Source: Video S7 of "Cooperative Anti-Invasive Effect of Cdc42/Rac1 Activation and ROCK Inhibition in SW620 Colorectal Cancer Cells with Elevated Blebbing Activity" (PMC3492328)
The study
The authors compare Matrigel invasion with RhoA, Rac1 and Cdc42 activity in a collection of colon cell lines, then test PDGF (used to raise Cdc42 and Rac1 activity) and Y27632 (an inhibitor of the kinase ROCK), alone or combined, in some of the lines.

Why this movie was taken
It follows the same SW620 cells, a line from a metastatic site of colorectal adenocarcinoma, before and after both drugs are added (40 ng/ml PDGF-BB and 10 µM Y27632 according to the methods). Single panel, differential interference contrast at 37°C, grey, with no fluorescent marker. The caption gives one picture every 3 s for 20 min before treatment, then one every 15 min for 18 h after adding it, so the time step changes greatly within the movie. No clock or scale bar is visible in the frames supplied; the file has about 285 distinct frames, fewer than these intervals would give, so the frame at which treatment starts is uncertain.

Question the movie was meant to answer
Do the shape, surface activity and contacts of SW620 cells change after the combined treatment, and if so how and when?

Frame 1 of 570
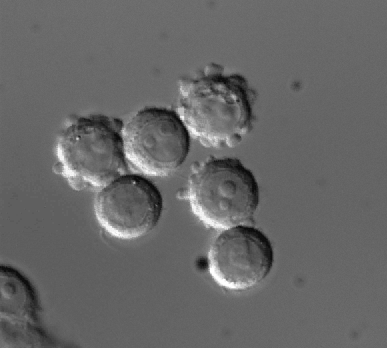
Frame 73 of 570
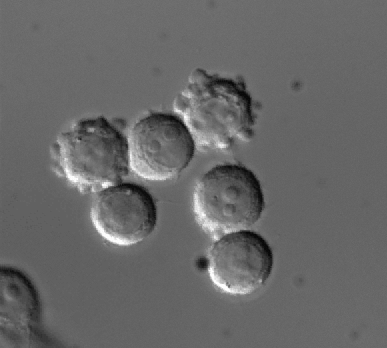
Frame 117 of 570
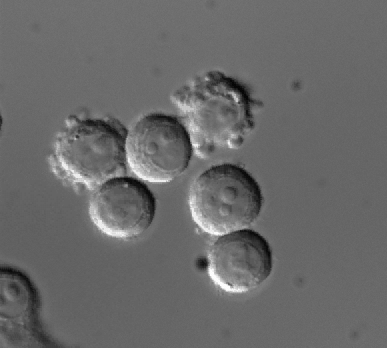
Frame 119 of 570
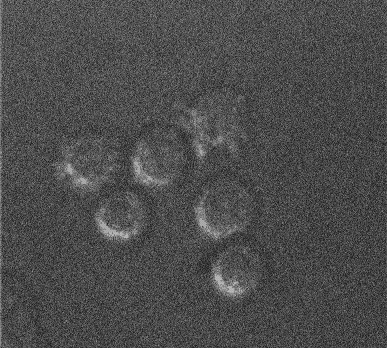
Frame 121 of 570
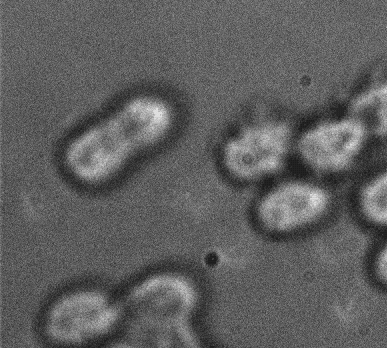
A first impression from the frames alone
Cells that blebbed before treatment become the early shape-changers. Seen: three cells bleb at the start (uppermost, leftmost, nucleated). The nucleated cell is among the first to elongate (about 215), the uppermost is the first teardrop (227), and the leftmost sends the first long process across a gap (287) and becomes a cone by 305. Of the three that never bleb, the trio's lower cell and the lowest cell stay round longest, while the central cell is an exception and spreads. Inference: blebbing may mark cells with high Rho-ROCK tension, weak membrane-cortex attachment or an already active cortex, so relaxing ROCK would release the largest shape change in these cells. Bleb state could then predict drug response cell by cell, which a population invasion assay would miss. Six cells is too few to exclude chance.

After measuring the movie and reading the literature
Early blebbing does not clearly predict later spreading
In six colon cancer cells filmed before and after two drugs, the two that were still bubbling when the drugs were added later grew the longest extensions, but bubbling cells were not reliably the first to lose their round shape, and six cells are too few to tell a link from chance.

The first reader proposed that SW620 cells that bleb before PDGF plus Y27632 change shape early, so blebbing might forecast drug response. The decisive test, many cells with single-drug and untreated controls, cannot be run: this is one movie of six cells, and no other movie opened follows cells across treatment.

The starting states are real. Edge motion marks two strong blebbers (top 11.5, left 10.4), a weak one (nucleated, 7.1) and three quieter cells (3.7 to 5.5). But the nucleated cell calms to 4.0 before drug, so two of three starting blebbers still bleb at treatment. Their blebbing ends over frames 150 to 190, while they are round.

The timing part fails. Body roundness is lost in the order nucleated, trio's lower, top and central together, left, with the lowest cell round to 315; a stricter threshold puts left fifth of six. Exact p-values are 0.1 to 0.6 for three blebbers against three and 0.27 to 0.8 for two against four. Because those contours clip tips, I measured reach with processes included. Top and central then start together at about 229 and left follows at about 287; p is 0.13 or higher.

The extent part survives weakly. The two persistent blebbers reach furthest, about 2.1 and 1.85 times baseline. The quiet central cell is third at 1.5; the nucleated cell, counted by the reader as a blebber, reaches only 1.1.

The supposed slow cells have another story. The trio's lower cell spreads by 263-315, then rounds and divides at about 349; the lowest stays round and divides at about 377. The three cells that divide are the three that extend least, and the three undivided at the end extend most. That split was also noticed afterwards and proves no cause. Size is entangled too: the three named blebbers are the largest cells.

The source paper says these blebbing cells stop blebbing and flatten, shows this movie in Figure 3b, and plots spreading only by population. The nearest other paper already describes spindle, blebbing and round SW620 cells, loss of blebbing with Y27632 and spontaneous switching. In freshly plated cells, longer blebbing goes with later attachment.

Conclusion: blebbing arrest followed by spreading is real and published. That early blebbing predicts early shape change is not supported in these six cells. A link with extent rests on two cells and cannot be separated from division, position, size or chance. Rho, ROCK and cortical tension are untested.

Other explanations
1. Blebbing marks high Rho-ROCK tension, so ROCK relaxation gives the largest shape change (about 15%). For: 2 of 2 persistent blebbers extend furthest; SW620 blebbing is ROCK-dependent in print. Against: left is late by both onset measures; central, a non-blebber, is early; the third blebber had stopped before drug and hardly extends. Mechanism untested: the movie has no Rho, myosin, tension or membrane-attachment readout.
2. Cell size (about 5%, overlapping). Contour areas at frames 180-211: top 4499, nucleated 4137, left 4126 px against central 3704, lowest 3686, lower 3538: 3 of 3 named blebbers are the largest. Against: size does not order onset or extent (nucleated large, hardly extends).
3. Free edge and neighbours (about 7%). Top and left lie outside and extend into open space or to a neighbour. Against: the lowest cell has free edge and stays round.
4. Spontaneous switching without drug (about 3% as sole cause). The nucleated cell stopped blebbing before drug; spontaneous switching in SW620 is published. No untreated long movie exists to exclude it.

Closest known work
PMC3283740 (opened), the nearest: SW620 cells are spindle, blebbing or round; 10 µM Y27632 sharply lowers blebbing and raises spindle cells; a blebbing cell can spread, then return or stay spread. Same: line, drug, mixed bleb states, reversibility. Differs: does not, in the passages read, ask whether blebbing predicts time or extent of response.
PMC6414319 (opened): in freshly plated stem cells and other cell types, blebbing stops before attachment and spreading; cells that bleb longer attach later; Y27632 helps. Same: bleb arrest then spreading. Differs: newly plated cells, and blebbing goes with delay.
PMC3492328 (source, opened): the drug effect at population level.
PMC2561063 (listing only): ROCK1-LIMK2 in spread but not blebbing cancer cells.
Seven searches (26-28, 33-35, 38; titles and abstracts only) found no test of pre-drug blebbing as a single-cell predictor. What would be left as new is only that predictive relation, and it is not established here.

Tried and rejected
Two watershed segmentations failed by label drift and merged neighbours and were discarded. Polar contours kept with the caveat that they clip tips; the process-inclusive reach was added because that bias favoured my reading. It raised the support for extent, but not for onset. No exact duplicate frames were found, and consecutive frames have largely independent noise, so the supposed 285 distinct frames was not confirmed. Drift, focus jump and frame-rate change checked. Edge-motion scores rise at 200-212 in several cells mainly because the frame interval lengthens (inference). A late rough, blebby cell at lower left, frames 490-520, was seen but its history is off-frame.

